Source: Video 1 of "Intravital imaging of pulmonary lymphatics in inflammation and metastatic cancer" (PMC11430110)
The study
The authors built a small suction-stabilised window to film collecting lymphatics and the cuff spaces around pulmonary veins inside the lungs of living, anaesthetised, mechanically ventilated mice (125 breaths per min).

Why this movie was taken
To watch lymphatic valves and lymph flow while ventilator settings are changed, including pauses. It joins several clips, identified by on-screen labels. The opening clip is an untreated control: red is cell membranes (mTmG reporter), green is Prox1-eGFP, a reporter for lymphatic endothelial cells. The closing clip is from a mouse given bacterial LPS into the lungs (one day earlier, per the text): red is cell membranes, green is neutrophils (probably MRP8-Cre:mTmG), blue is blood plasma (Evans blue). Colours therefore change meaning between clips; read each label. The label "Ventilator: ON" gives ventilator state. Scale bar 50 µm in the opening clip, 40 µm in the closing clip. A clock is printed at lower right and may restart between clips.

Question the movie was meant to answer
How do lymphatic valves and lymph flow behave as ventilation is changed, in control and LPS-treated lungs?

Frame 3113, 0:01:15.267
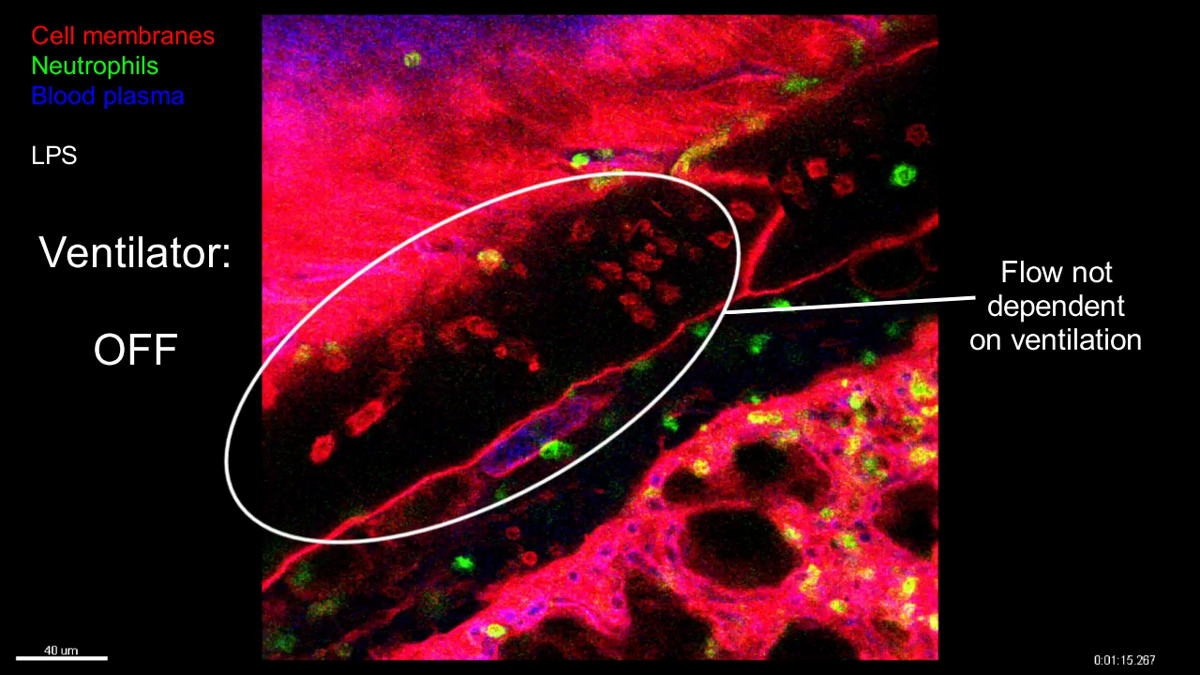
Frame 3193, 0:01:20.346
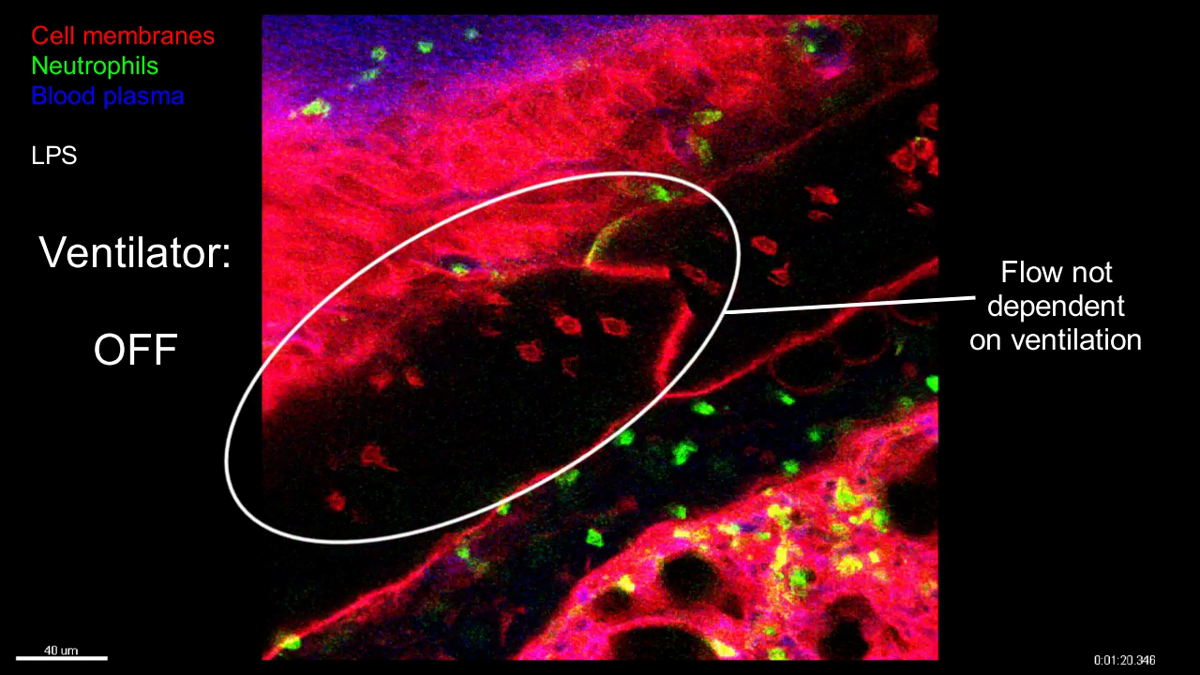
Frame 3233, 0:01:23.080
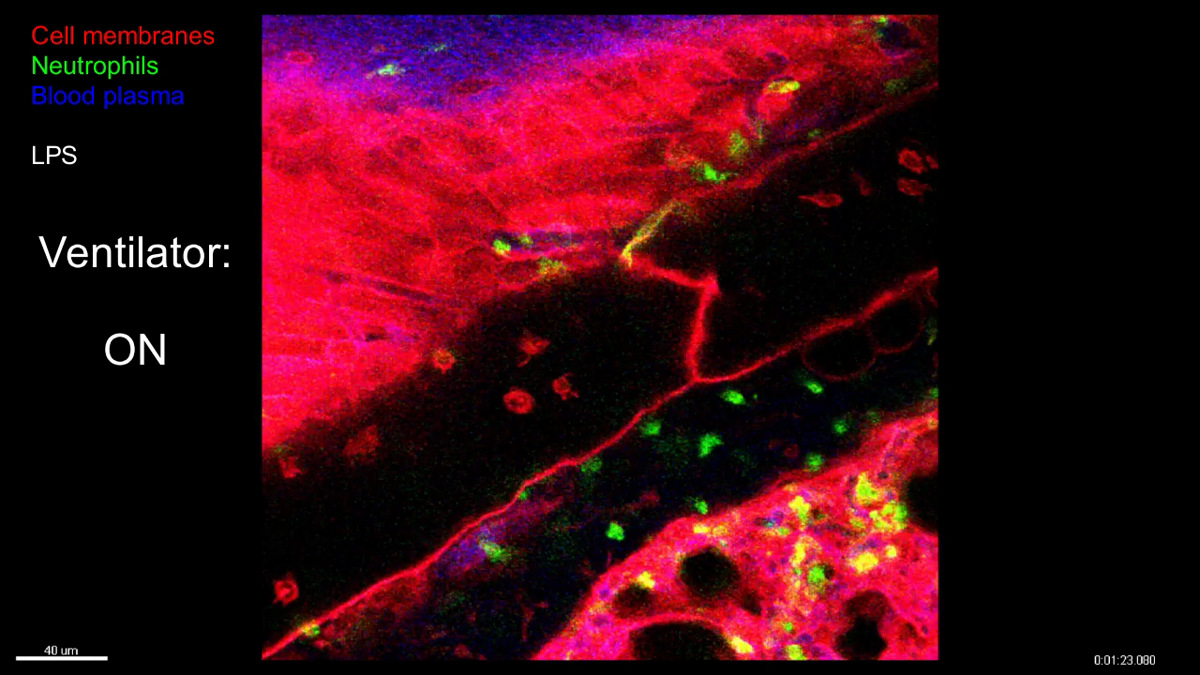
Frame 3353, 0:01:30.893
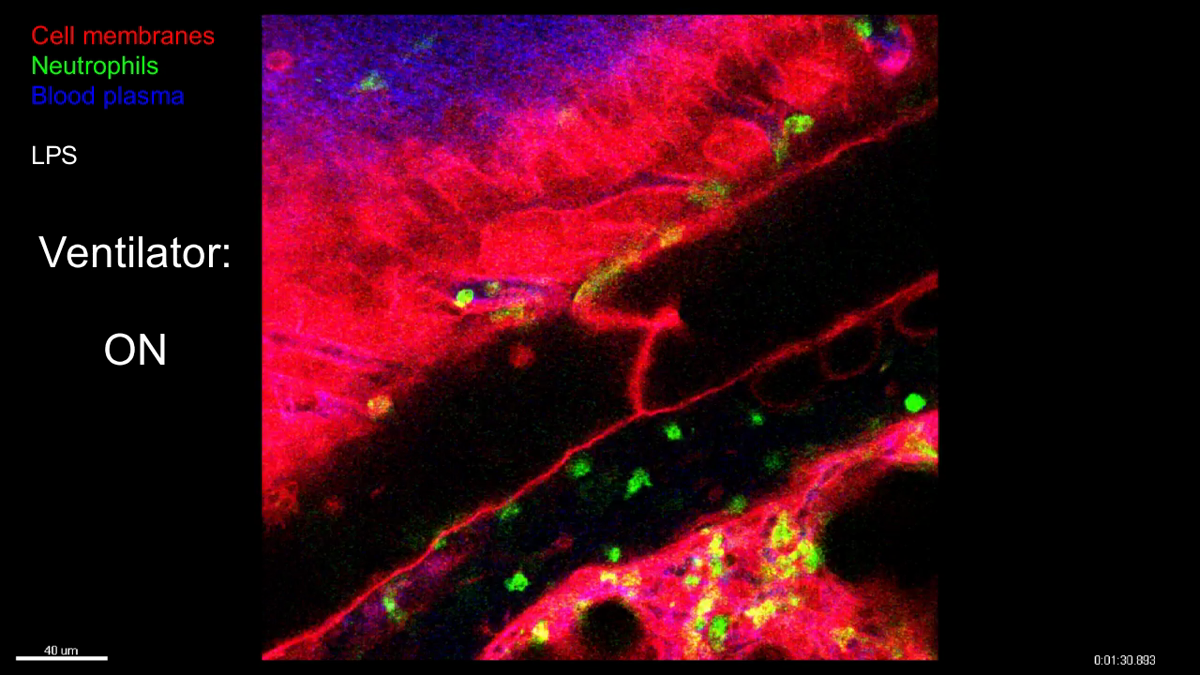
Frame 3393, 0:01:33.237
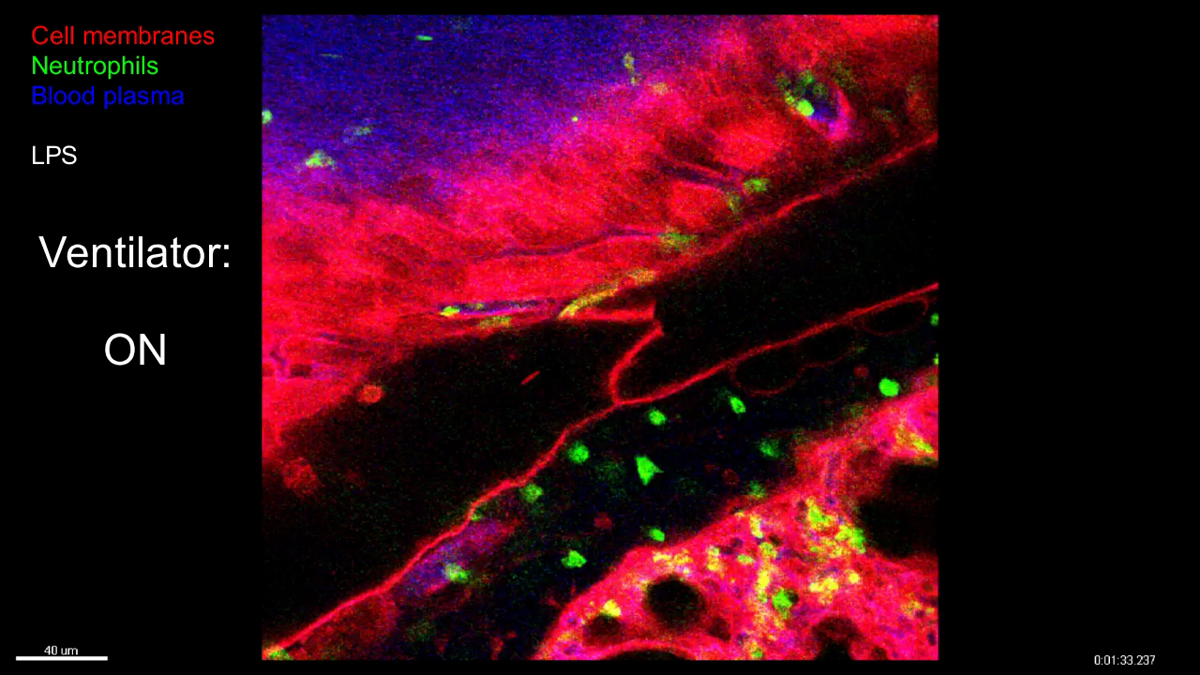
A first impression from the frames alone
A dense group of leukocytes arrives about eleven seconds into the pause and then clears. Seen: the trunk carries only single cells for the earlier part of the clip, then many membrane-labelled cells enter from 1:12.9 (ventilator off since 1:01.6), fill the lumen, cross the valve and are nearly gone by 1:30.9 with ventilation on. Inference: cells may be stored upstream, perhaps behind another valve or in initial lymphatics, and released together when tidal back-pressure stops, when the lung deflates, or by chance. If triggered, ventilation would be holding back cell-rich lymph rather than only pumping it. One event cannot separate trigger from coincidence.

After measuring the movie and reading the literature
A surge of immune cells swells lung lymphatic
In one inflamed mouse lung, once, about eleven seconds after the ventilator was stopped, a surge of immune cells entered a lymph vessel that had held only a few cells, and the imaged vessel widened at the same time; the other stopped-ventilator recording from an inflamed lung in the same movie showed no surge, so the cause is unknown.

Whether the pause caused the burst cannot be tested here: there is one burst, in 1 of 2 LPS pauses, with no breathing, pressure or ECG record.

The burst itself is real. In the second LPS field the trunk held a median of 6 cell-like objects during 32 s of ventilation and 5 in the first 11 s of the pause. By eye, several cells kept their place beside the valve, though a few others came and went. At 1:12.9 streaked cells entered from upstream. By 1:13.7 there were 16 objects, by 1:14.9 cells were beyond the valve, and the median for the rest of the pause was 16. It fell to 9 in the first five seconds of labelled ventilation and to 5 in the next five.

The lumen changed too. Its traced width, 93 px (about 41 um, maximum 102 px) at baseline, was 107 px just before or as cells appeared, 132 px as they spread, at most 185 px (about 81 um), and 123 px at the end. Alveoli and the cuff capillary stayed in view across the onset, so a focus jump did not create the cells. The plane changed later and may inflate the width. The simplest reading is a bolus of fluid and cells from an unseen upstream compartment; the source is inferred.

The back-pressure idea predicts release soon after each pause. Here it took eleven seconds, and the other LPS pause showed none. In the paper, cells slow during pauses (n = 4) and speed up with tidal volume (n = 5). Tissue movement continued in the pause, and streaked cells fell in some moving frames, but the same rhythm had run for about ten seconds without a burst, and width often dipped with movement. Sampling at 0.39 s cannot separate breathing effort from heartbeat. Chance is the leading explanation, since cell counts are uneven in LPS movies with no marked pause.

The authors circle this passage as flow independent of ventilation, and report continued flow and distension after LPS. The journal version, read at keywords, adds cardiac or extrapulmonary drive. What is left as new is the timing and size of one burst with acute widening, not found in the text read or three searches. Fig S1 panels were not viewed.

Repeated pauses at full frame rate, with airway pressure, respiratory effort and ECG, would decide.

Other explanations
1) Chance arrival in patchy flow (0.5). For: one event; 1 of 2 pauses; uneven counts in media-2 and clusters in media-6 with no marked pause. Against: maximum 10 objects in 32 s of ventilation at this site; a width change comes with it.
2) Movement during apnoea (0.35). For: motion continues in the pause; wall jumps at 3061, 3127 and 3169 are about 40-55 px; streaked cells appear in 3079, 3103 and 3127. Against: the same rhythm ran for about 10 s with no burst, with a jump of about 20-30 px at 3037; ventilated motion is comparable (wall SD 20 px) and gave no burst; width often dips in the moving frames (75 at 3013, 83 at 3037, 108 at 3103, 124 at 3169). Sampling at 0.39 s aliases 0.70 Hz with 1.86, 3.26 and 4.42 Hz, so breathing effort and heartbeat cannot be told apart.
3) Loss of back-pressure (0.15). For: inside the pause. Against: delay, the negative pause, Fig 2H and 2I; more, not fewer, cells at high tidal volume in media-2.
4) Field or focus drift exposing cells already there (about 0.05 as sole cause of the counts). Against: stable landmarks and directed transit. For: it may inflate later width.
5) Downstream obstruction. Against: cells pass the valve and continue.

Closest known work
PMC11430110 (opened, read in full): nearest; same movie, continued flow in pauses and LPS distension reported. Left as new: the timing, size and return of this one burst and the widening that goes with it. PMC11837973 (opened at keywords only): journal version, suggests cardiac or extrapulmonary drive; same remainder. PMC6440485 (not opened, search abstract only): dendritic and T cells arrest or cluster in skin afferent capillaries; no lung or apnoea release in the opening seen. PMC7763507 (not opened, search summary only): extrinsic and intrinsic lymph pumping; background.

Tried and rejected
Whole-image phase correlation during ventilation gave erratic shifts and was used only to show label changes and movement. A first wall trace jumped to the alveolar edge and was discarded, then replaced. Reopening the main movie for finer sampling was refused, so movement frequency stays aliased. A first count of media-2 and LPS field 1 returned nothing and was simplified; its fixed masks do not follow tissue motion. Against my reading: LPS field 1 shows no burst; width falls to 74-75 px in early pause and dips in many moving frames; the 114 px value at 3061 is itself a moving frame, so I rely on the 107 px values after it. No cell speed or formal cell track was measured. Three literature searches only.

